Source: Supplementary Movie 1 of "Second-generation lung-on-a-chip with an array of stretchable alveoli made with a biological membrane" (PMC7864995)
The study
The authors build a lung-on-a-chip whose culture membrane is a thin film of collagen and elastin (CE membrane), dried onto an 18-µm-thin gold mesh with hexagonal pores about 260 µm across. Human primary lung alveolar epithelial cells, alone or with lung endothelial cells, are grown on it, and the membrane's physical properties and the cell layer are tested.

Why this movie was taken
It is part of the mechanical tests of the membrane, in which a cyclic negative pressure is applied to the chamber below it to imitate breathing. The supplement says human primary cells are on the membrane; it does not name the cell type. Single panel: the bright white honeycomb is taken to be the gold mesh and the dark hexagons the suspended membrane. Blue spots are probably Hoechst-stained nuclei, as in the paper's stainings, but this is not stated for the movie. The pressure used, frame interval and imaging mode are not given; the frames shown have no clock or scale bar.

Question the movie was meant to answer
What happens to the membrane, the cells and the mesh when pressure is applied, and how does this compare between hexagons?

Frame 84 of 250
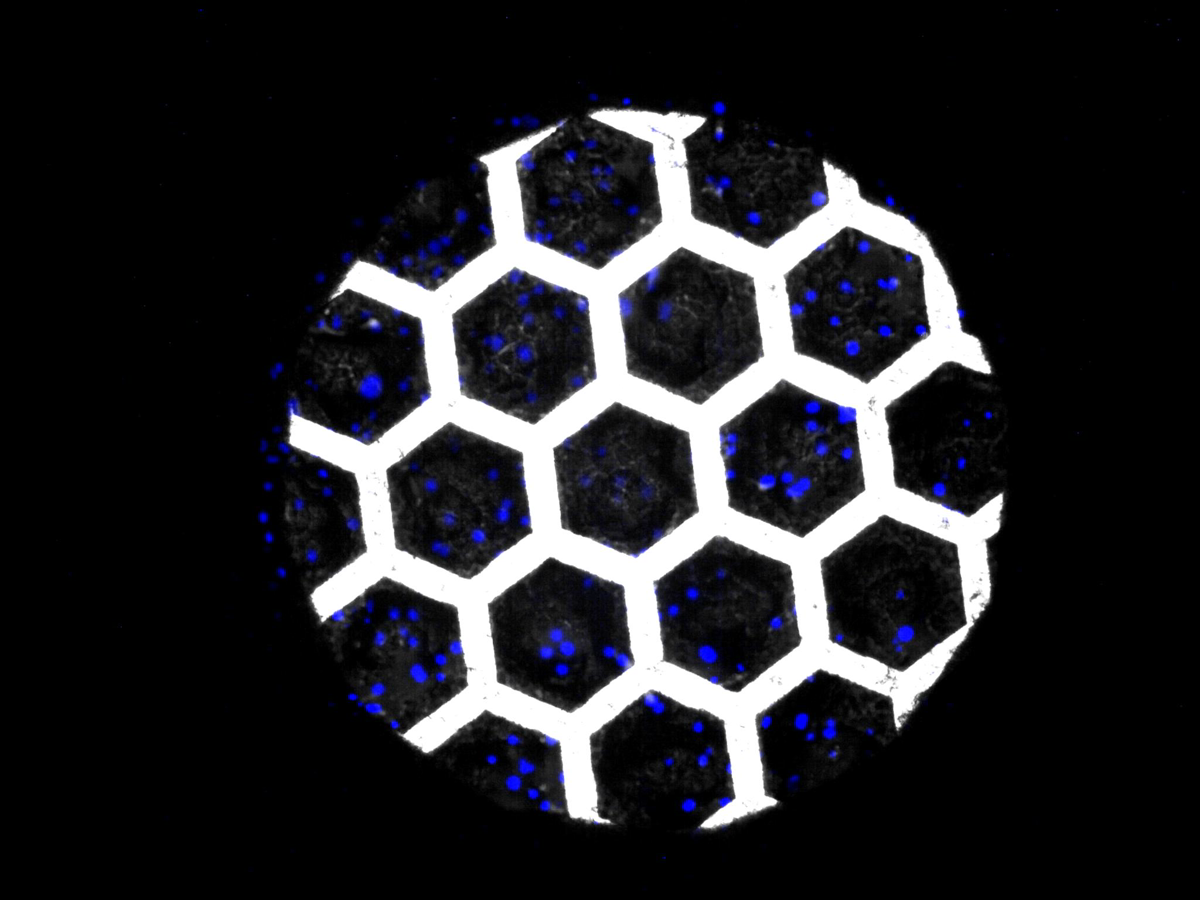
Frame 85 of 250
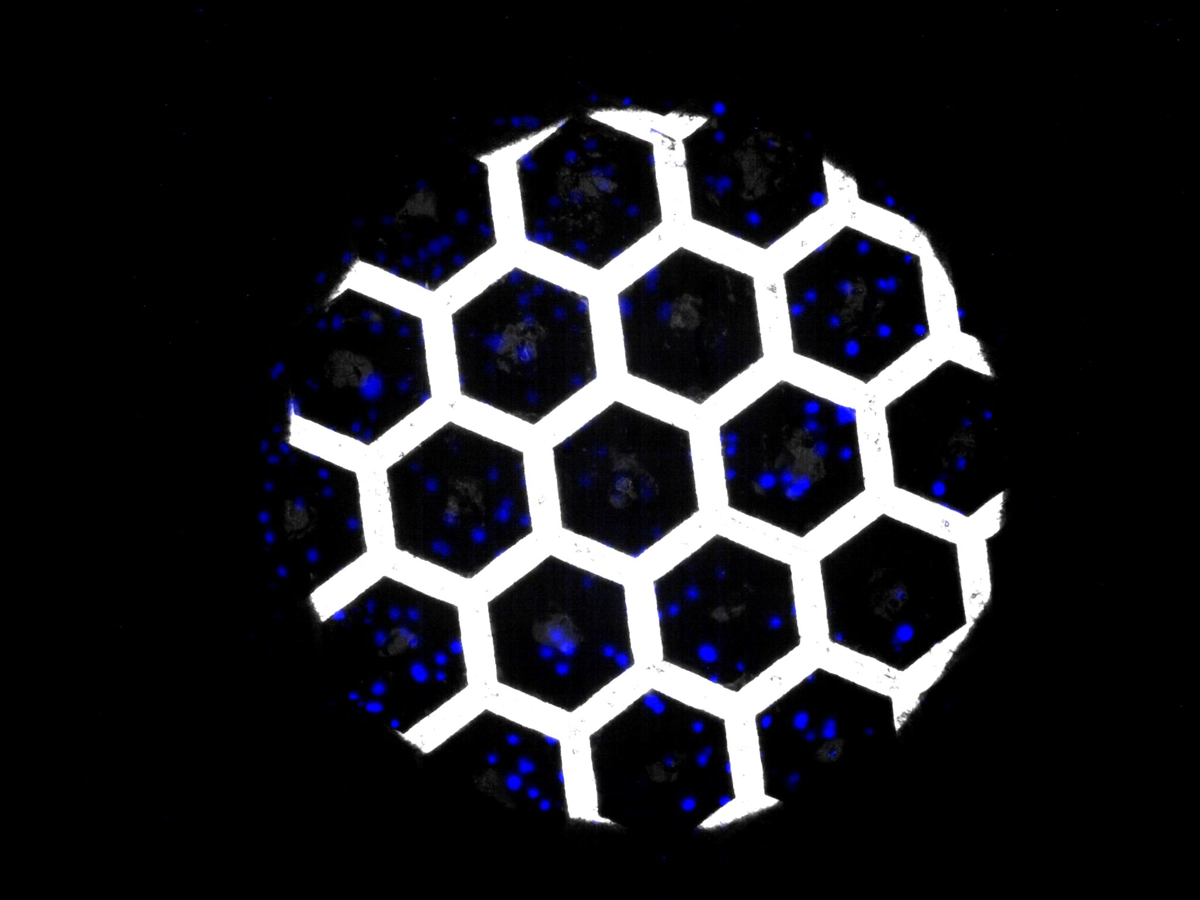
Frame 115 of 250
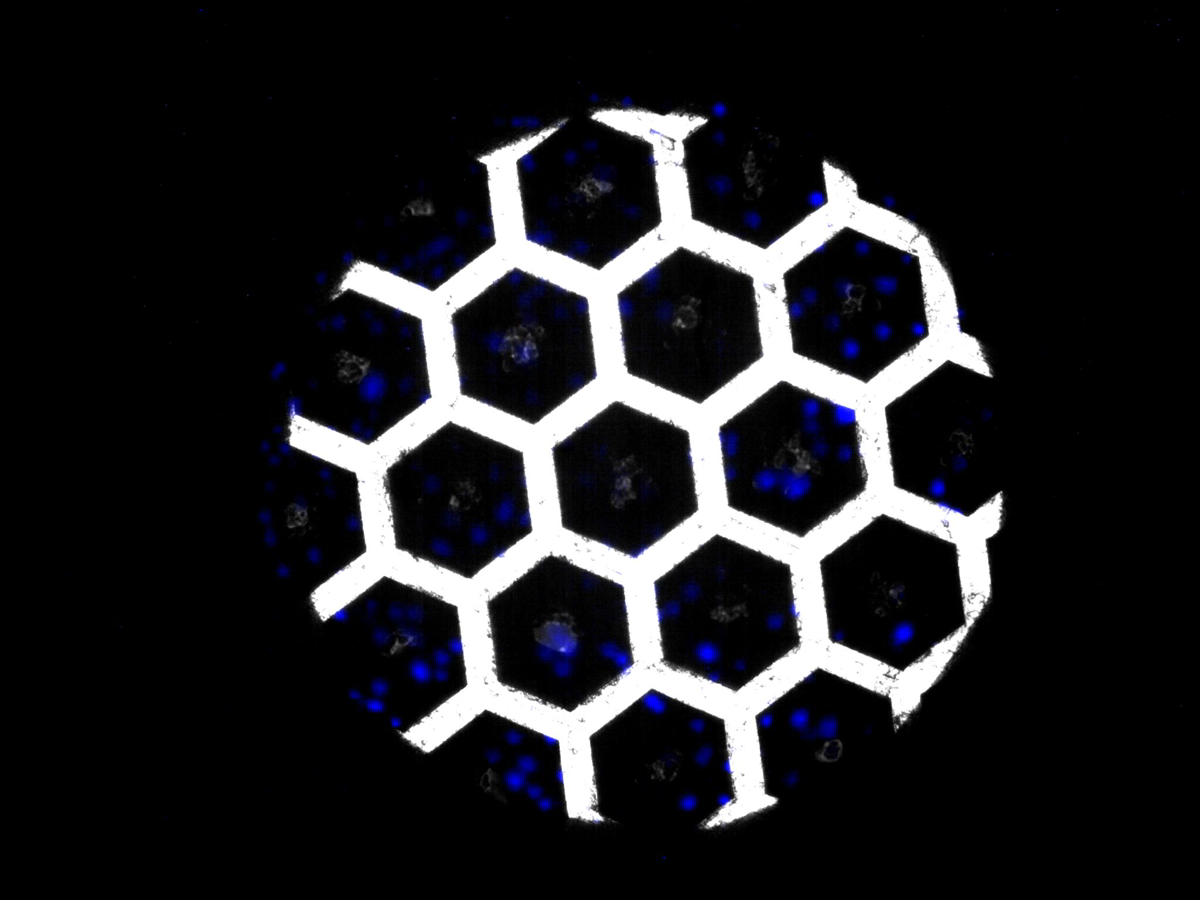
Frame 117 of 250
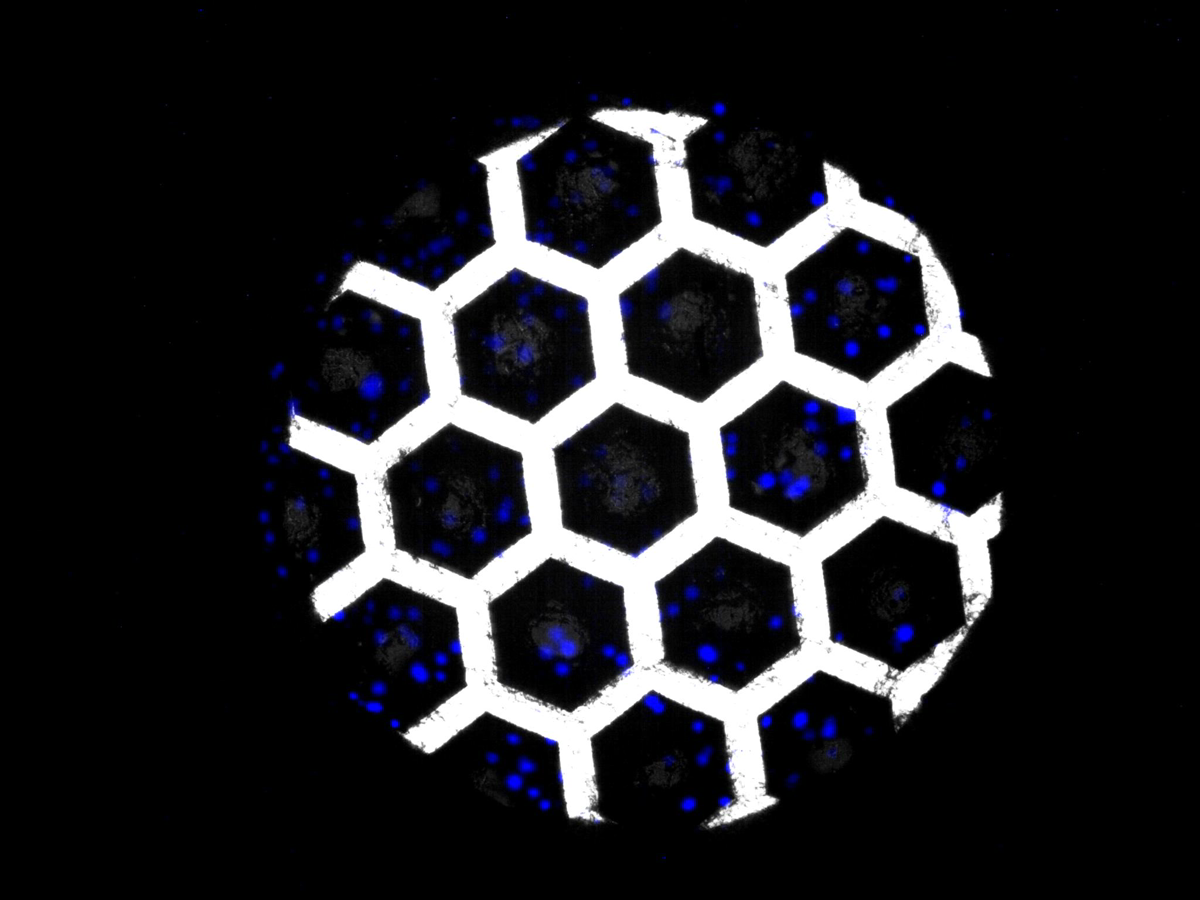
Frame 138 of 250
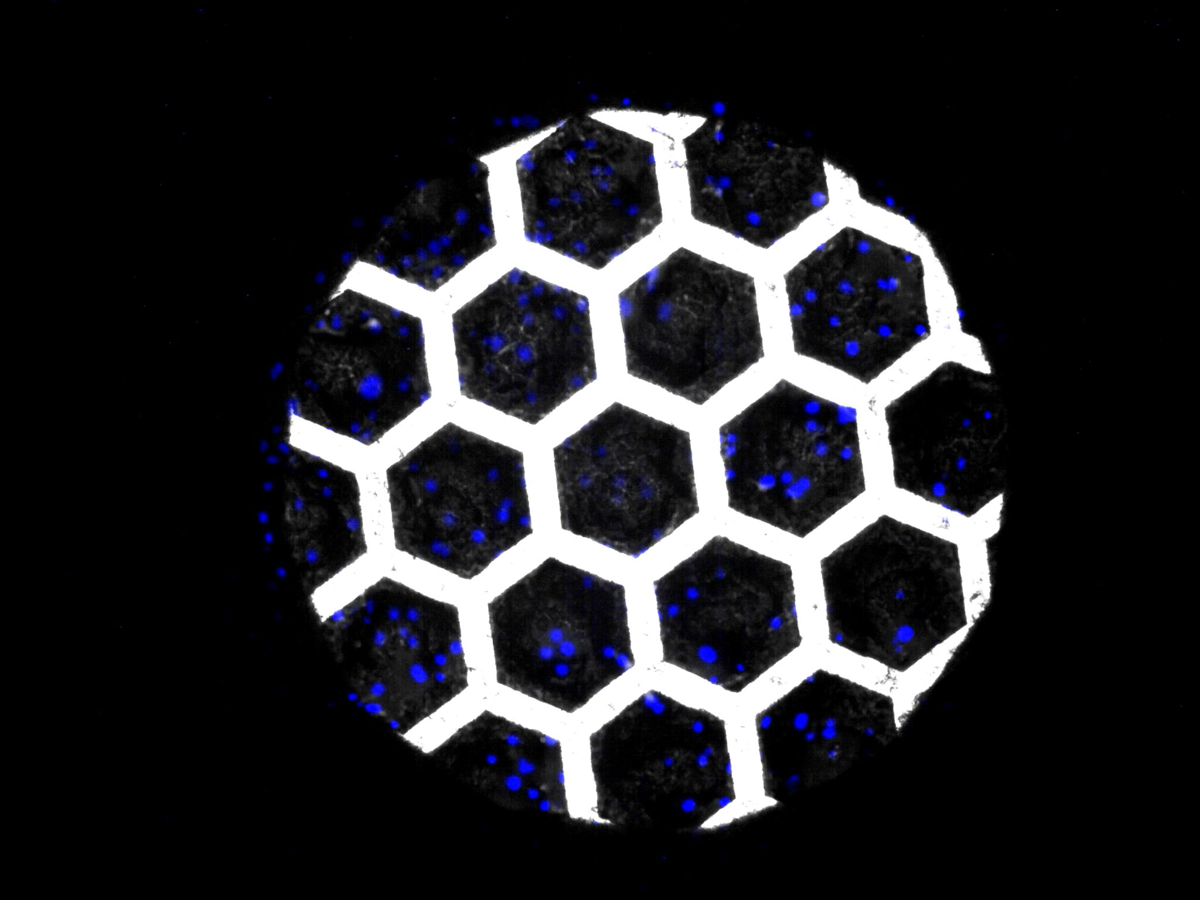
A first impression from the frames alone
Under load the mid-span matrix texture gets crisper while nuclei next to it blur. Seen: by frames 93-107 the central patch resolves into fine, sharp rounded outlines, while nuclei touching the same patch spread into haze, and the mesh edges roughen over the same slow phase. Inference: if mid-span film simply left one shared focal plane, its texture should blur too. Options: the reflected and fluorescent signals are focused at different heights; reflected contrast depends on slope rather than focus; or the mesh and film shift together slowly, bringing the dome apex toward the reflected-light focus while the bars leave it. A real separation of cells from film is least likely, since nuclei return to the same arrangement. This matters because nuclear blur has been read as film depth.

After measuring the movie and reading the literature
Crisp pore centres are probably curved-mirror reflections
When the film is sucked into domes, fluorescent nuclei blur while a fine grey pattern sharpens at the pore centres; the pattern is most likely light reflected from the flat-lying top of a bumpy curved surface, not film coming into focus or cells lifting away, though the imaging set-up needed to prove this is not described.

A cell-covered collagen-elastin film is sucked down through hexagonal pores four times. The first reader saw the grey texture at pore centres become crisper while neighbouring nuclei blurred, and asked whether nuclear blur measures film depth.

First, the limits. There is one movie, without z-stacks, imaging settings or raw channels, so the cause is inferred. One prediction of my explanation, that the pattern should contract as the dome deepens, was not met.

The observation holds in nine complete pores and four loads. Nuclei drop to 0.46 of resting peak, then 0.28; 46 of 48 fall further during the hold. The grey fine-to-mid detail ratio rises from about 0.71 to 0.83, in 8 or 9 of 9 pores per load. Blurring the resting grey by 3-5 px would leave detail of 0.5-1.2; 4.9 is observed. Yet the texture is crisper only than just after loading: the ratio is higher at rest in 9 of 9 pores. Absolute detail, unlike the ratio, does not follow nuclear blur through the hold.

The two colours pick opposite parts of the dome. Grey survives at the centre and nearly vanishes on the slopes in 9 of 9 pores and 4 of 4 loads; nuclei survive best near the mesh. A confocal slice at mesh height would keep the rim. The loaded texture repeats almost exactly between loads in 9 of 9 pores, but picks out its own resting pattern in only 3 of 9, against 9 of 9 for the same test just after release. Some similarity remains, so real film detail may contribute.

Specular reflection fits best, at about 70%. Only film lying nearly perpendicular to the optical axis returns light to the objective, and bumps on a curved mirror concentrate it into bright outlines. A toy ray trace at the paper's sag looks similar, but its parameters were chosen. A separate reflected-light focus remains possible at about 15%; blurring the loaded pattern did not recover the resting one. Slow sinking of the mesh probably adds to nuclear blur, since rim nuclei fade too. Nothing measured supports cells separating from film; Supplementary Fig 7 shows the layer bowing as one line.

The colours are offset by one or two frames, so frames at a pressure step should not be compared across colours.

The paper does not discuss this where I read it. The principle is known: reflection microscopy of airway mucus uses surface slope as contrast. In this movie, grey sharpness should not be read as focus; nuclear blur remains a plausible but uncalibrated sign of depth.

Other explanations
1. Reflected-light focus lies below the mesh, so the apex moves into focus (about 15%). FOR: gradual gain of detail; mesh edges degrade. AGAINST: rest is finer than late load in 9/9 pores by ratio and 7/9 by half-width; if rest were a defocused version of the loaded pattern, blurring the loaded pattern should match it, but own-pore match stays 0.10-0.44 and is best in only 2/9, 5/9, 5/9 at blur 2, 3, 4 px (control 9/9 each). These blur tests assume Gaussian defocus, so they weaken it but do not exclude it.
2. Confocal section at the mesh plane (3%). AGAINST: it would keep the rim and lose the centre; the reverse is seen in 9/9 pores, 4/4 loads.
3. Mesh and film sink together slowly: a probable contributor to nuclear blur. Nuclei at 60-80 px fall to 0.70 of early load, central ones to 0.56; the paper says the mesh deflects slightly. It does not alone explain the grey pattern, and mesh roughening has a different time course.
4. Display scaling or codec refinement (about 8% as main cause). FOR: the black floor falls from 7 to 0 and is clipped, and raw channels are unavailable; the blockiness test failed. AGAINST: the ratio drifts for about 20 frames under load but settles in a few after release.
5. Channel delay: real, but 1-2 frames, too short for a 25-frame coexistence.
6. Cells lifting off (<2%): repeatable pattern, nuclei return to place, blur graded smoothly with radius.

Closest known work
PMC13672628 is nearest (opened, passages): reflection microscopy of airway cultures images the local slope of the mucus surface to the optical axis. Same: reflected brightness encodes slope. Differs: deliberate, cilia-driven mucus waves, no pressure dome, no nuclear comparison. What is left as new is only this instance: the effect, probably, in a stretched alveolus chip, opposite to nuclear focus.
PMC12701019 (opened, passages): confocal reflection of airway cultures; samples rotated until the reflection was maximal, meniscus areas avoided. Same: orientation matters. Differs: measures liquid height.
PMC8087714 (abstract only): curvature of a reflecting surface from virtual-image magnification. Differs: industrial mirrors.
PMC12593192 (opened, passages): alveoli-on-chip, deflection by z-plane displacement; no such texture effect in the passages found.
PMC9272139 (opened, passages): breathing chip; nothing comparable in the passages found.

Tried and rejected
Uniform contraction of the pattern: not found. Detail divided by mean grey: confounded by falling mean and clipped floor. Absolute detail SD as a sharpness clock: does not track nuclear blur in any load. Claim that loaded and resting textures are unrelated: too strong; own pore is above the median of the others in 6/9, and early load in 7/9. Patch shrinking during the hold: only 6/9 pores in each load. Line-scan origin of the lag: no row dependence. Block-artefact test failed for memory, not repeated.

